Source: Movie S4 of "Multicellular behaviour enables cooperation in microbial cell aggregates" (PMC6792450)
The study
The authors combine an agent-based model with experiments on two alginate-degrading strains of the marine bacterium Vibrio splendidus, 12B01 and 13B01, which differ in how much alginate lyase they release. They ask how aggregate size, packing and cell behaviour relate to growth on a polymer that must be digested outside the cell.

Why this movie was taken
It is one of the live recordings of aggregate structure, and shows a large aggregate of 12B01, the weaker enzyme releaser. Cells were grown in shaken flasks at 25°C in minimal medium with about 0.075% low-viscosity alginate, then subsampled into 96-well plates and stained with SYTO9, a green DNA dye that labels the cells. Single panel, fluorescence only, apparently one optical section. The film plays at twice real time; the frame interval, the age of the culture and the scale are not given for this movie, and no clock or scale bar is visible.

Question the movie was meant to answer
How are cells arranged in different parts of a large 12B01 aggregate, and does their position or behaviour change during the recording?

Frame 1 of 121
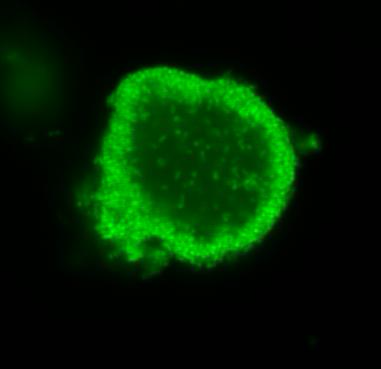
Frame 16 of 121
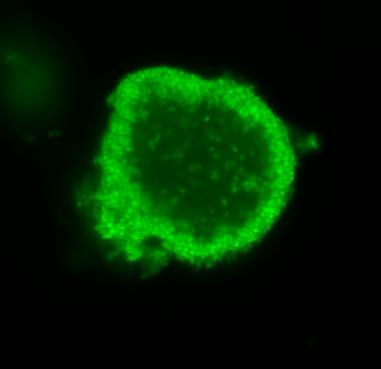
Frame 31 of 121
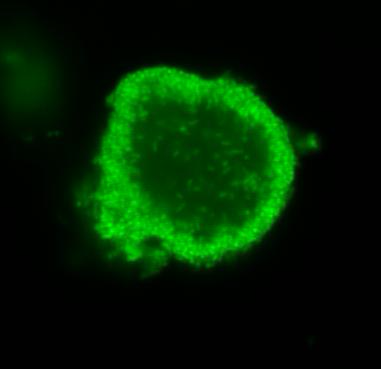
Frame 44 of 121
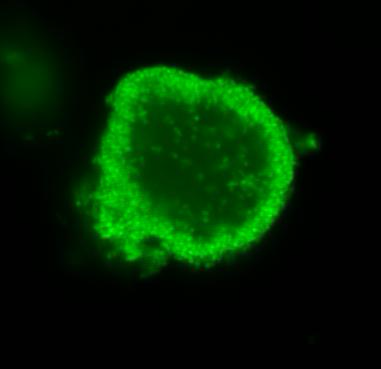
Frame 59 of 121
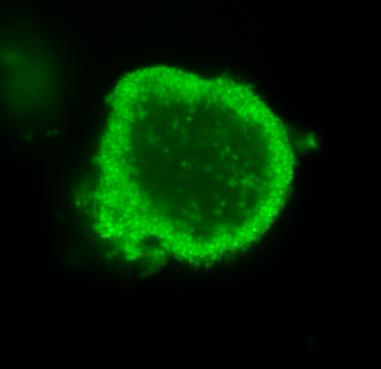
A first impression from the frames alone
Mobile single cells are plentiful inside the shell and almost absent outside it. Seen: many free cells wander in the core in every sampled frame. The surrounding medium in the same section shows only attached clumps and a few fixed specks, and no cell is seen crossing the shell. Inference: the shell may act as a cage that keeps already detached cells beside the aggregate's enzymes and oligomers. Hollowing would then be an internally liquefied, retained state that need not mean immediate dispersal. Alternatives are openings above or below the section, escaped cells that are quickly diluted, or too short a recording.

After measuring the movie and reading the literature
Loose cells stay inside a hollow bacterial aggregate
In one hollow ball of marine bacteria, about thirty loose cells move in each view of the centre while none is seen in the liquid just outside. A solid ball of the same strain shows the same contrast, and whether the wall holds the cells in was not tested.

The missing test first: nothing here shows that the shell holds cells in. That needs whole-aggregate stacks, an exit count over hours or an opened shell, and the files allow none of these.

The observation itself holds, for one aggregate in one section. About 31 cells per frame move in the core. Outside, 3 detections in 121 frames all lie on one blurred clump. Core cells pasted outside are recovered more than 90% of the time, falling to 24-77% after extra compression, so a few dim cells could be missed but not a core-like crowd. The same detector finds many free cells around 13B01 aggregates in both of its movies. The core count stays level. The shell pattern barely changes while the core pattern is scrambled between frames.

Several measurements count against a simple cage. Movie S3, a 12B01 aggregate without an empty cavity, has the same mobile interior and the same absence of free cells: 3 outside detections in 48 frames, all on a clump, with 153 of 160 pasted cells recovered. The contrast is thus not tied to hollowing. In S3 the movement also reaches closer to the surface. In S4 one bright spot moved within the shell, from 10 to 21 pixels below the outer edge, without reaching either face. The authors plot about 4% free-living cells for 12B01 against about 18% for 13B01, so a clean surround may be a trait of the strain. The recording covers about 12 s or 4 min, because the figure and the supplement disagree on the interval. Whether core cells swim is open: linked steps show no persistence, but that test is weak.

The source paper shows this aggregate in Fig. 3b and already suggests that mixing in a hollow helps the cells compete less at the core. It does not count inside against outside. The nearest paper I opened describes Pseudomonas microcolonies with swimming cells inside an immobile wall before dispersal. What remains new is the setting, a free-floating alginate-grown Vibrio aggregate, and a short-term count. A 2022 paper from overlapping authors could not be opened and may already report it.

My reading: a real contrast, seen in 2 of 2 12B01 aggregates and 0 of 2 13B01 movies, of a known kind. Retention by the shell is possible, about 30%, and untested.

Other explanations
Rivals 2, 3 and 5 can hold together with the best explanation.
1. Leakage above or below with dilution (about 30%). For: one section only. Against: 0 of 121 frames show a free cell and the core count is steady. Slow leakage is not excluded.
2. Recording too short to see exit (about 50%). The time base conflicts: 5 frames are 500 ms in Fig. 3, 10 s in the supplement; the film covers about 12 s or 4 min.
3. Passive drift in a liquid core rather than swimming (about 40%). For: velocity autocorrelation -0.06, 0.01, -0.03 and nearly linear displacement. Against: the capped linking step hides fast runs, and shuffled frames also give autocorrelations near zero, so the test is weak.
4. Compression or display hides outside cells (about 5% as the main cause). Against: pasted-cell recovery in S4 and S3 and the free cells found in S1 and S2. For: recovery drops to 24% under the harshest compression.
5. 12B01 releases few free cells, hollow or not (about 60%). For: S3 and Fig. S5B. Against: S5B is at 24 h, and the age of this culture is not given.

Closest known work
Nearest opened: PMC2654510 (passages), P. aeruginosa. Same: immobile wall around a central cavity with swimming cells, seen before seeding dispersal. Differs: surface biofilm, another species, cavity tied to Psl and cell death, read as preparation for dispersal. Left as new: a free-floating alginate-grown Vibrio aggregate and an inside/outside count over a short time.
PMC6792450 (source): same aggregate and the idea of mixing in the hollow; no such count.
PMC11493405 (passages): V. cyclitrophicus on alginate; breakdown products trigger motility and dispersal; no closed shell in those passages.
PMC10119383 (passages): 12B01 and 13B01 aggregation and enzyme secretion; no hollow core in those passages.
PMC8609355 (passages): V. cholerae cells enter voids in liquid aggregates; opposite direction.
Not opened: Schwartzman et al. 2022, Current Biology, overlapping authors, seen only as a reference; search did not find it, a guessed id was not in the collection. From memory, unchecked, it describes a static shell with a motile interior; it may already contain this finding.

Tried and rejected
Rejected as the cause of the contrast: drift, bleaching (2-3% loss), compression. Looked for and not found: an in-plane gap, a falling core count, a cell crossing the outer edge. Came out against a simple cage: the same contrast in non-hollow S3 and mobility near its surface, a moving spot in the S4 shell. Undecided: swimming or drift, real time scale. Not possible with these files: z-stack, long exit count, puncture.

